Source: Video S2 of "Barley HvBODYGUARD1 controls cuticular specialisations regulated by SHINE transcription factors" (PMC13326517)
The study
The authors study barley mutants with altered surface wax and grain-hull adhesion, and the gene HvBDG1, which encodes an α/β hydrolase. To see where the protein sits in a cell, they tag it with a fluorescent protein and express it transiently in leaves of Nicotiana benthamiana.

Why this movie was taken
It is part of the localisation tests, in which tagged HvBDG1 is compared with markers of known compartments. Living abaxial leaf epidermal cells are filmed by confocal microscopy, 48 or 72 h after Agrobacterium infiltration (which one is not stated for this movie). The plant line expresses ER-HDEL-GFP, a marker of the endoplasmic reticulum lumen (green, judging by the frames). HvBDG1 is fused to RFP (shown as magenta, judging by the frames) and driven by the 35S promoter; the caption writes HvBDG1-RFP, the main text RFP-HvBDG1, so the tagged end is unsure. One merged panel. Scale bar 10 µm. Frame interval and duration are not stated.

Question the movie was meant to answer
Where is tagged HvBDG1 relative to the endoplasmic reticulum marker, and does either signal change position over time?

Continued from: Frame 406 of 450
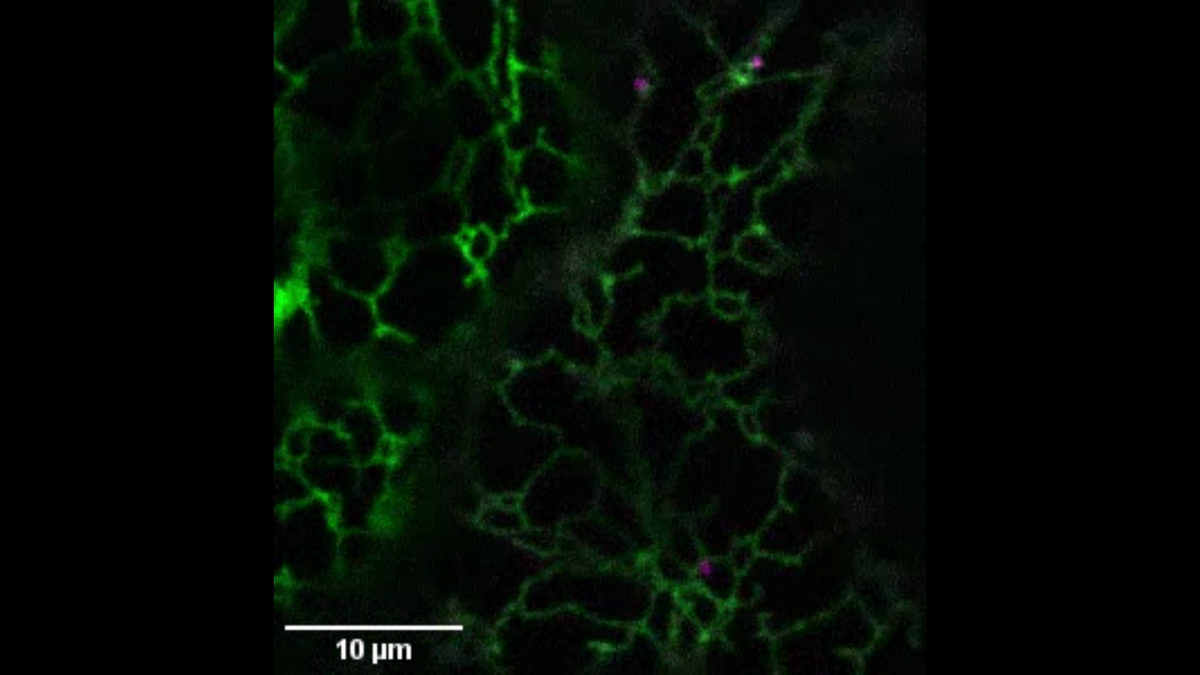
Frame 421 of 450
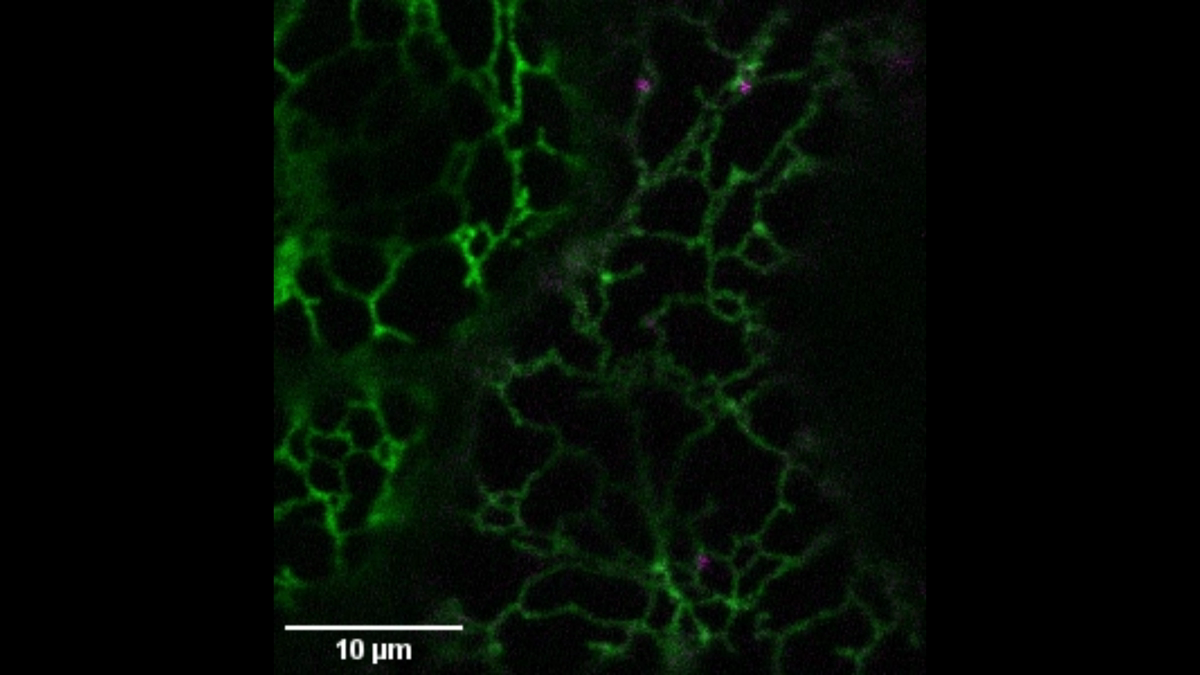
The HvBDG1-RFP body at the upper ER node moves about 1.5 µm and now lies against the node's other side, at the corner of the large polygon. It changes position around the node without leaving the ER, which fits sliding or intermittent tethering better than a fixed attachment, though exchange with another body is possible. The upper-loop and mid-mesh bodies shift less than 0.5 µm. A diffuse RFP patch appears near the upper cell edge, probably an out-of-focus body.

The expressing cell's ER tightens in places: small rings beside the large polygon narrow into nearly parallel tubules, a round loop becomes angular, and a lower ring collapses into a strand. Meanwhile the polygon's far corner becomes diffuse, and the lower mesh opens into clearer polygons.

In the neighbour, the large side sheet shrinks as a small polygon opens beside it, consistent with sheet-to-tubule conversion. A straighter tubule now leads to the paired rings, which persist with the three-way junction. This is one step after a repeat.

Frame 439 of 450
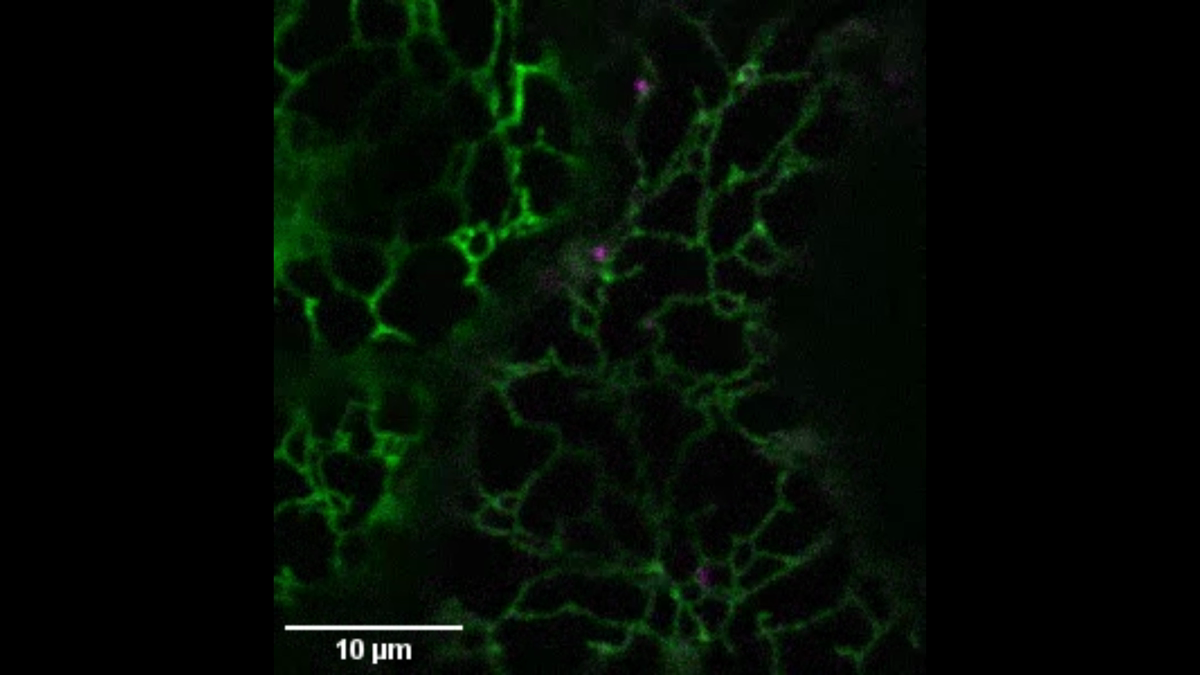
HvBDG1-RFP leaves one ER site and appears at another. The body at the upper node is gone, and the node has rounded into a small ring, so the ER there persists without it. A bright body now sits near the cell border, less than 2 µm from the knob of a short ER tubule. The two sites are about 12 µm apart, too far to match, and arrival from another depth is possible. The mid-mesh body shifts just under 1 µm and dims, while the upper-loop body stays parked.

Around them, the expressing cell's lower vertical strand fades, a fine mesh near the border resolves into a small ring, and a hazy sheet carrying both signals broadens at the far side, perhaps a local focus change.

In the neighbour, a cluster of small polygons loses internal walls and merges into larger openings, while HDEL-GFP thickens along an upper strand and the side sheet becomes diffuse. The paired rings and three-way junction hold, still consistent with anchoring. All this is one step between repeated images.

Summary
The cortical ER of these leaf epidermal cells is a net of lumen-connected tubules and small sheets, reshaped while some sites stay fixed. In plant cells generally, actin and myosin drive this, and ER–plasma membrane contacts are proposed to anchor it (PMC5216105); neither is labelled here. The file holds 30 distinct images, each shown for 15 frames, and no real interval is given, so times are frame numbers and rates are unknown.

HDEL-GFP shows both cells exchanging sheets and tubules in both directions. In the expressing cell, a compact mesh formed over frames 91–121 and opened over 136–151. A strand pulled taut by 244 had slackened by 259. Of two bridges seen at 322, one was gone by 346 and the other persisted. The neighbour, with little HvBDG1-RFP, remodelled similarly, while its three-way junction and ring site persisted, though the rings deformed.

HvBDG1-RFP lay in bright bodies up to about 1 µm across and, more weakly, along the ER net itself. Some bodies parked beside ER, others shifted or vanished. At one ER node, one body was present from 301 to 346 and left by 361. A second came about 4 µm down a strand between 322 and 391, touched the node, shifted around it by 421 and was gone by 439, suggesting loose, successive contacts.

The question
The movie answers partly. HvBDG1-RFP forms two pools. A weak one follows the HDEL-GFP tubules of the expressing cell in every image checked. At equal HDEL-GFP brightness it is about three times the RFP level on the neighbour's ER, so it is not just GFP spill-over. The authors' other localisation movie also shows HvBDG1-RFP in a net as well as in bodies. The bright pool is in discrete bodies, mostly beside ER tubules (frames 1, 169, 361, 439). By a rough estimate they hold under a quarter of the cell's RFP in this plane. Lumen and membrane cannot be told apart.

Both signals change position: bodies move or are replaced (121–151, 346–361, 421–439), while the ER rearranges and its RFP follows. Speeds cannot be established, few routes can be followed, and some disappearances may be changes of depth. A protein made in the ER and passing through Golgi or post-Golgi bodies would look like this; the Arabidopsis relative BODYGUARD has been described as extracellular (a study listed in PMC2760142). No marker tests this, and overexpression and the uncertain tagged end also limit the conclusion.

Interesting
1. One HvBDG1-RFP body stays within about 1 µm of its starting place beside the small upper ER loop from frame 1 to 439, while others come and go. It dims by roughly 30% as the ER pool loses only about 10%, which could reflect focus, bleaching or export. I am confident of the persistence, less so that it is one body. Photoconversion, with Golgi and endosome markers, would test identity and turnover.

2. Certain ER features outlast the remodelling around them: the neighbour's three-way junction and ring site, and a short free-ended tubule near the border in the expressing cell. They may be ER–plasma membrane contacts; persistence is clear, cause a guess. VAP27 or SYT1 co-imaging and actin depolymerisation would test this.

3. HDEL-GFP tubules in the expressing cell are about two-thirds to three-quarters as bright as the neighbour's throughout. HvBDG1 expression, transgene silencing or focal depth could explain it; my confidence in a biological cause is low. Z-stacks of many cells expressing free RFP, catalytically inactive HvBDG1 or active HvBDG1 would separate these.

